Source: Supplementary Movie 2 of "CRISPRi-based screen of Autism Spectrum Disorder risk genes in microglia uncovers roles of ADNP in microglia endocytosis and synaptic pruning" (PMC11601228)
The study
The authors make microglia (iTF-Microglia) and neurons (iNeurons) from human iPSCs, grow them together, and build a fluorescence assay for the handling of neuronal synaptic material by microglia, for use in a CRISPRi screen of autism risk genes.

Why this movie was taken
It is part of the basic description of the coculture assay; no gene knockdown or drug is mentioned for it. Gray: microglia carrying a membrane label (given as Lck-mApple in the related figure legend). Green: neurons expressing synaptophysin, a presynaptic protein, fused to Gamillus, an acid-tolerant green fluorescent protein that should stay visible in acidic compartments. The label is mainly presynaptic, but some is also in neuronal cell bodies. Single panel, live time lapse, 31 frames, 233 by 331 pixels. Cocultures were generally used after three days together. Frame interval, total duration and scale are not given, and no clock or scale bar is apparent in the two frames seen.

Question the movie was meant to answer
How do the microglia and the green synaptophysin-Gamillus puncta behave relative to each other over time?

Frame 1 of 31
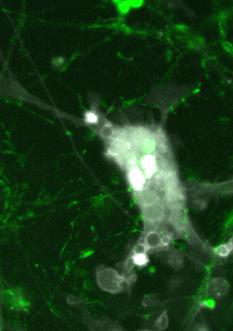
A human iPSC-derived microglia sits among neurites of cocultured iPSC neurons, and the experiment asks whether and how it takes up their presynaptic material. Lck-mApple anchors to membrane lipids, so it outlines the microglia's surface and the vacuoles derived from it. Synaptophysin, a synaptic vesicle protein, carries Gamillus in the neurons. In microglia generally, actin-driven processes probe and engulf material, and the resulting phagosomes acidify and fuse with lysosomes; Gamillus should keep glowing there until it is degraded, so internalized cargo can be followed.

The cell already looks highly endocytic. Its thick body extends several processes, one ending in a thin, spread lamella along a beaded neurite, and mApple-lined vacuoles crowd the base of two processes. Their lumens are mostly dim, so they probably hold fluid or unlabelled cargo, as macropinosomes or phagosomes would. Synaptophysin puncta line neurites and touch the cell's margins, and a separate Gamillus-positive body lies just beyond the vacuolated process. One rounded compartment in the body carries Gamillus signal, suggesting earlier uptake, though a single plane cannot exclude overlying material. The brightest bodies are saturated, so their contents remain uncertain; they may be lysosomal or dense membrane accumulations. No uptake can be claimed from one frame.

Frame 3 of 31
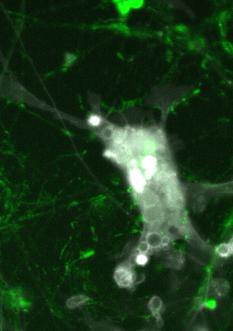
The microglia is remodelling its membrane at the process tips while its body stays put, which suits local sampling better than migration. The broad, thin-walled tip beyond the vacuolated process draws in and crumples within one frame, then tightens into a brighter, compact ball with ring-like folds. Lck-mApple probably brightens because membrane is being stacked, not because more reporter is made. Actin-driven ruffles folding back on themselves, as in macropinocytosis, would look like this; simple retraction could too, and no sealed vesicle is seen leaving. Meanwhile the saturated body at the process base loses about a third of its area, as a folded membrane store would when it unfolds. Near a neighbouring, dimmer process, an arched ruffle curls toward a tailed ring, so ruffling is not peculiar to this tip.

The larger basal vacuoles persist, so they turn over more slowly than the ruffling tip. A dark-lumened vacuole becomes distinct nearby, either newly formed or newly in focus.

The Gamillus-positive body moves two of its own diameters in one frame, so it is loose, then nearly vanishes without entering a membrane-lined compartment. It probably left the focal plane, so this is not uptake. Most synaptophysin puncta along the neurites stay in place.

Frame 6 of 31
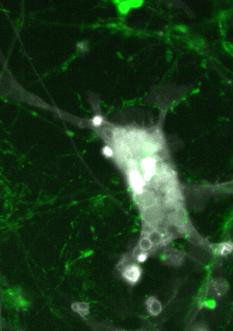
The microglia keeps working its surface and vacuoles without visibly taking in synaptic cargo. At the process tip, a side loop of membrane folds onto the ruffled ball within about two frames, leaving a smaller, brighter knot nearer the body. This favours retraction with inward folding, but a sealed vesicle is still not resolved. The older bright body at the process base keeps dwindling, to about a third of its first area.

Behind it, the largest vacuole narrows while its neighbour enlarges slightly, and a small adjoining one breaks into tiny profiles. Fluid loss and membrane fission, as in maturing macropinosomes, could explain this; a focal shift could too. On the flank, a bright nub rounds into a sphere that looks almost detached, perhaps a bleb.

The Gamillus-positive body reappears beside the vacuolated margin, supporting the focal-drift explanation, then stays just outside the cell. Farther off, a membrane-labelled swelling slides along a synaptophysin-bearing neurite that was already there; the neurite does not lengthen. The swelling is probably attached microglial membrane rather than a growth cone, though its origin is out of view. The neighbouring ruffle has closed into a ring around a dark lumen, as a macropinosome would.

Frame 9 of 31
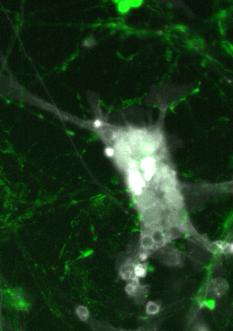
The microglia pushes its process tip out again, so the earlier retraction was one phase of a ruffling cycle. Thin mApple-lined loops unfold from the compact ball within one frame, then round into a cluster of pale-walled compartments beyond it, while the ball shrinks. Stored folds probably supply this membrane, with actin driving the protrusion; the older bright body at the process base also dwindles almost to nothing, and so does most of a similar bead on another process. The ring-lined lobes could be new macropinosomes or cupped ruffles seen in cross-section; whether they are sealed is unresolved.

The Gamillus-positive body moves along the process and ends up against the bright knot. The advancing ruffles may have caught or drawn it in, but drift remains possible. It stays outside any visible membrane ring, so this is contact at most, not uptake.

The two vacuoles at the process base persist with dim lumens and hardly change size. At the tip touching a neurite bundle, bright membrane folds spread outward, while most synaptophysin puncta hold position, so ruffling here strips no visible cargo.

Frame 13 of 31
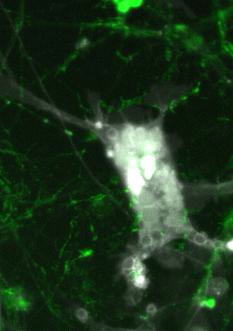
The microglia now appears to engulf the Gamillus-positive body, the best uptake candidate so far. In the first frame after contact, membrane ruffles reach around it and a thin curved sheet opens beyond, like a phagocytic or macropinocytic cup. The sheet then folds in, and the body travels about two of its own diameters into the middle of a tightening mApple-rich cluster within two frames. Its synaptophysin signal stays there as a patch about as large as before, while the bright knot re-forms farther out. Actin-driven ruffles probably drew the body in. Because it stays with the remodelling membrane, chance drift is now less likely, but a sealed compartment is not resolved and overlap in depth remains possible. The body came in loose; no synapse is seen being pulled off a neurite.

In the process touching the neurite bundle, the ruffled tip contracts into a bright ball. An elongated vacuole forms behind it, rounds up and moves toward the cell body; its dim lumen suggests a macropinosome carrying mostly fluid. The older basal vacuoles shrink slightly, consistent with slow fluid loss.

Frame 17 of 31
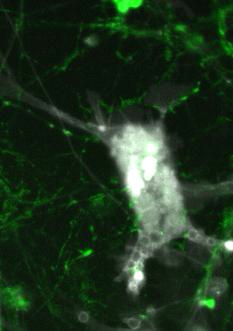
The microglia holds the captured synaptophysin material in its process tip while rounded compartments form behind it and line up toward the cell body. The thin sheet beyond the knot collapses into spiky folds within one frame, then tightens into a small ring-like lobe that draws up against the knot. Beside the cargo, a pale-walled compartment rounds up, and by the end several lie in single file along the process. Closed macropinosomes probably move inward here, perhaps by dynein on microtubules; the file alone says little about cargo. For about three frames the Gamillus signal peaks in a dimmer pocket with brighter membrane around roughly three-quarters of it, as a body held in a cup or phagosome would look; then the wall is no longer distinct. The saturated knot beside it makes its outline patchy, so full enclosure remains unproven.

In the neurite-contacting process, the dim vacuole continues toward the body and shrinks, fitting inward transport with fluid loss, and a second small ring appears behind the tip. This suggests repeated macropinocytosis there, with no visible synaptic cargo, as the tip compacts further. The flank nub fades into the surface, so it had probably not detached.

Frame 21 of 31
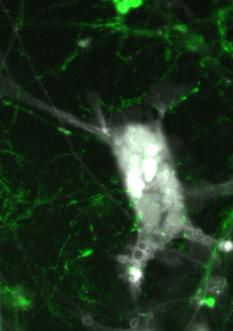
The microglia separates its fluid-filled vacuoles from the captured synaptic material, holding the Gamillus signal at the process tip. The ring-like lobe merges into the bright knot within one or two frames, and the whole tip shortens toward the body. Behind it, dark-lumened compartments sharpen into a file. Between two frames, the one nearest the knot is lost as its neighbour looks larger, so they may have fused, as macropinosomes commonly do, though a focal shift is possible.

The Gamillus signal that had bordered a compartment ends up against the knot, and the vacuoles nearer the body stay dark. They therefore probably carry fluid, while the cargo sits in or on the folded membrane of the tip, where saturated mApple hides much of it and its enclosure cannot be judged.

A new ruffle emerges from the process flank and persists, so sampling continues beside the retracting tip. The older basal vacuoles become hard to distinguish, while small rings still line the neurite-contacting process without visible synaptophysin inside.

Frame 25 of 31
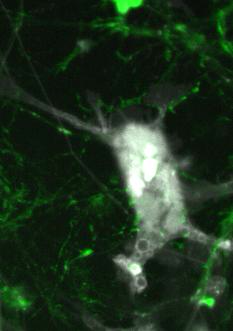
The microglia is enlarging its fluid compartments by fusion while it forms new ones at its surface. In the vacuolated process, two neighbouring dark-lumened vacuoles become one elongated compartment within a frame, and this rounds into a single larger vacuole in the next. Its radius, about 6.3 pixels, is close to what pooling the two earlier volumes would give (5.8 to 6.4). That is what homotypic macropinosome fusion should look like, with membrane tension rounding the merged compartment, and is clearer than the possible fusion noted earlier.

Beyond the knot, a thin loop of membrane extends, curls on itself and tightens into a dark-lumened ring, probably a new macropinosome, though its closure is not proven. On the body's flank, a curved sheet rises beside synaptophysin-bearing neurites, broadens into a loop and crumples within about three frames; the neighbouring puncta shift a little as it sweeps past, but it leaves no visible vesicle and carries none away.

The Gamillus signal remains with the bright knot, readable only at its edge because the membrane label saturates the centre, while the fused vacuole and new ring stay dark. Vigorous fluid sampling therefore continues without evident transfer of the captured synaptic material into these compartments.

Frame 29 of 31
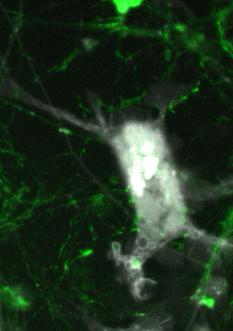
The microglia is unfolding its stored membrane into new ruffles on both sides of the captured synaptic material. The side ruffle sends out a thin loop that swells into a balloon over about two frames, then shrinks within one frame to a small ring on a stalk. Beyond the knot, the dark-lumened ring narrows as a wavy sheet extends past it, and an open, curved cup stands there a frame later. Actin probably drives both protrusions; neither is seen to seal, and neither holds a distinct synaptophysin punctum.

Meanwhile Lck-mApple dims in the knot, probably as its folds feed these ruffles, uncovering a compact Gamillus signal about as large as the body that was loose earlier. The captured material is therefore probably a single body that saturated membrane signal had been masking. Because Gamillus tolerates acid, its persistence cannot tell an acidified phagosome from surface-held cargo.

The fused vacuole keeps nearly the same size. The bright tip at the neurite bundle flattens as its own membrane store disperses, without removing visible puncta.

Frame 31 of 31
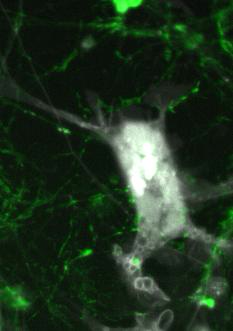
The microglia now turns a ruffle into rounded vacuoles, as macropinocytosis would. The open cup at the process tip folds over into a scalloped loop within one frame, then resolves into two taut, dark-lumened rings side by side, while a pointed lamella extends past them. Actin-driven closure followed by membrane fission, with tension rounding the products, would explain this; sealing from the medium is still inferred. Neither ring holds a distinct synaptophysin punctum, so they probably carry fluid.

As the knot's membrane label clears, the captured Gamillus-positive body proves to sit in a dimmer pocket with an mApple-labelled edge around about three-quarters of it, beside small dark-lumened rings. It is therefore probably engulfed rather than stuck outside, though a single plane cannot show complete closure. It does not move toward the cell body, and its signal is no weaker than when it was loose, so no degradation is evident. The side ruffle crumples and shows faint Gamillus signal, possibly from an underlying neurite. The fused vacuole becomes less distinct, by shrinkage or defocus. The neighbouring mApple-labelled process raises another large loop. Most neurite puncta remain in place: the movie supports capture of loose material, not synapse stripping.

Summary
A human iPSC-derived microglia samples its surroundings with actively folding process tips while its body stays in place among neurites. No frame interval or scale is given, so times are frame numbers. Lck-mApple shows one tip collapsing into a compact membrane knot (frames 1–6) and unfolding again by frame 9. Between frames 9 and 13, its ruffles gather around a loose Gamillus-positive body that had lain just outside the cell. This body stays in the tip through frame 31, moving about two of its own diameters toward the cell body as the process shortens, but without visible delivery into it.

Meanwhile, dark-lumened vacuoles form, move inward in the neurite-contacting process (frames 10–18), shrink and apparently fuse (frames 22–25). The largest early vacuole loses about half its volume by frame 11, if spherical; macrophage macropinosomes shrink similarly by losing ions and water (PMC9203271). Ruffles resolve into dark-lumened rings both here (frames 29–31) and at a neighbouring process (frames 1–8). Actin probably drives the ruffling, and membrane tension and fluid loss probably shape the vacuoles, but neither was measured.

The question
The movie answers partly. Most puncta stay on their neurites although some shift, while the microglia repeatedly ruffles beside them without visibly removing any. From frame 3 to 31, the loss near the cell (1 of 12 puncta) is no more than a hint above that far from it (4 of 56); with so few nearby, a small effect, or nibbling of presynaptic pieces as seen in mouse slices (PMC5964317), could be missed. One loose Gamillus-positive body behaves differently: it lies outside in frames 1 and 6, contacts the knot by frame 9, is surrounded by ruffles by frame 13 and remains with the tip to frame 31. By then a membrane-labelled edge runs around about three-quarters of it, approaching the ringed Gamillus compartments that are carried toward the cell body in the paper's Movie 3. This supports engulfment. Complete closure and acidification are not shown, no loss of signal suggests degradation, and the body's synaptic origin is inferred from its label. Gamillus signal inside the cell body at frame 1 suggests earlier uptake, but overlap in depth remains possible.

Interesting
1. Fluid vacuoles and captured cargo appear to stay separate: vacuoles fuse while the Gamillus body remains in the tip (frames 17–31). The fused vacuole's size matches the pooled volume of its two parents. This could mean separate sorting routes. Confidence is moderate to low, because closure is unresolved. Test with fluid-phase dextran, a surface-quenching or membrane-impermeant label, and fast three-dimensional imaging.

2. Membrane-rich knots may act as reservoirs at several sites. The main knot compacts by frame 6, reopens by 9, re-forms, and dims as ruffles extend in frames 26–30; a bright body at the same process base disappears by about frame 10, a bead on another process by about 17, and the neurite-side tip compacts to about frame 18 and disperses by 27. Confidence is moderate, since focus also changes brightness. Test with volumetric or electron microscopy, an actin reporter, and actin or PI3K inhibition.

3. The Gamillus-bearing compartment in the cell body gains membrane-label signal until it saturates, and comes to look nearly continuous with neighbouring saturated bodies (frames 17–31). Its Gamillus content cannot be read once both labels saturate. It could be fusing with lysosomes or other membrane, but the cell body as a whole also brightens, so focus or display may contribute. Confidence is low. Test with unsaturated separate channels, LAMP1 and a pH reporter, with and without bafilomycin.

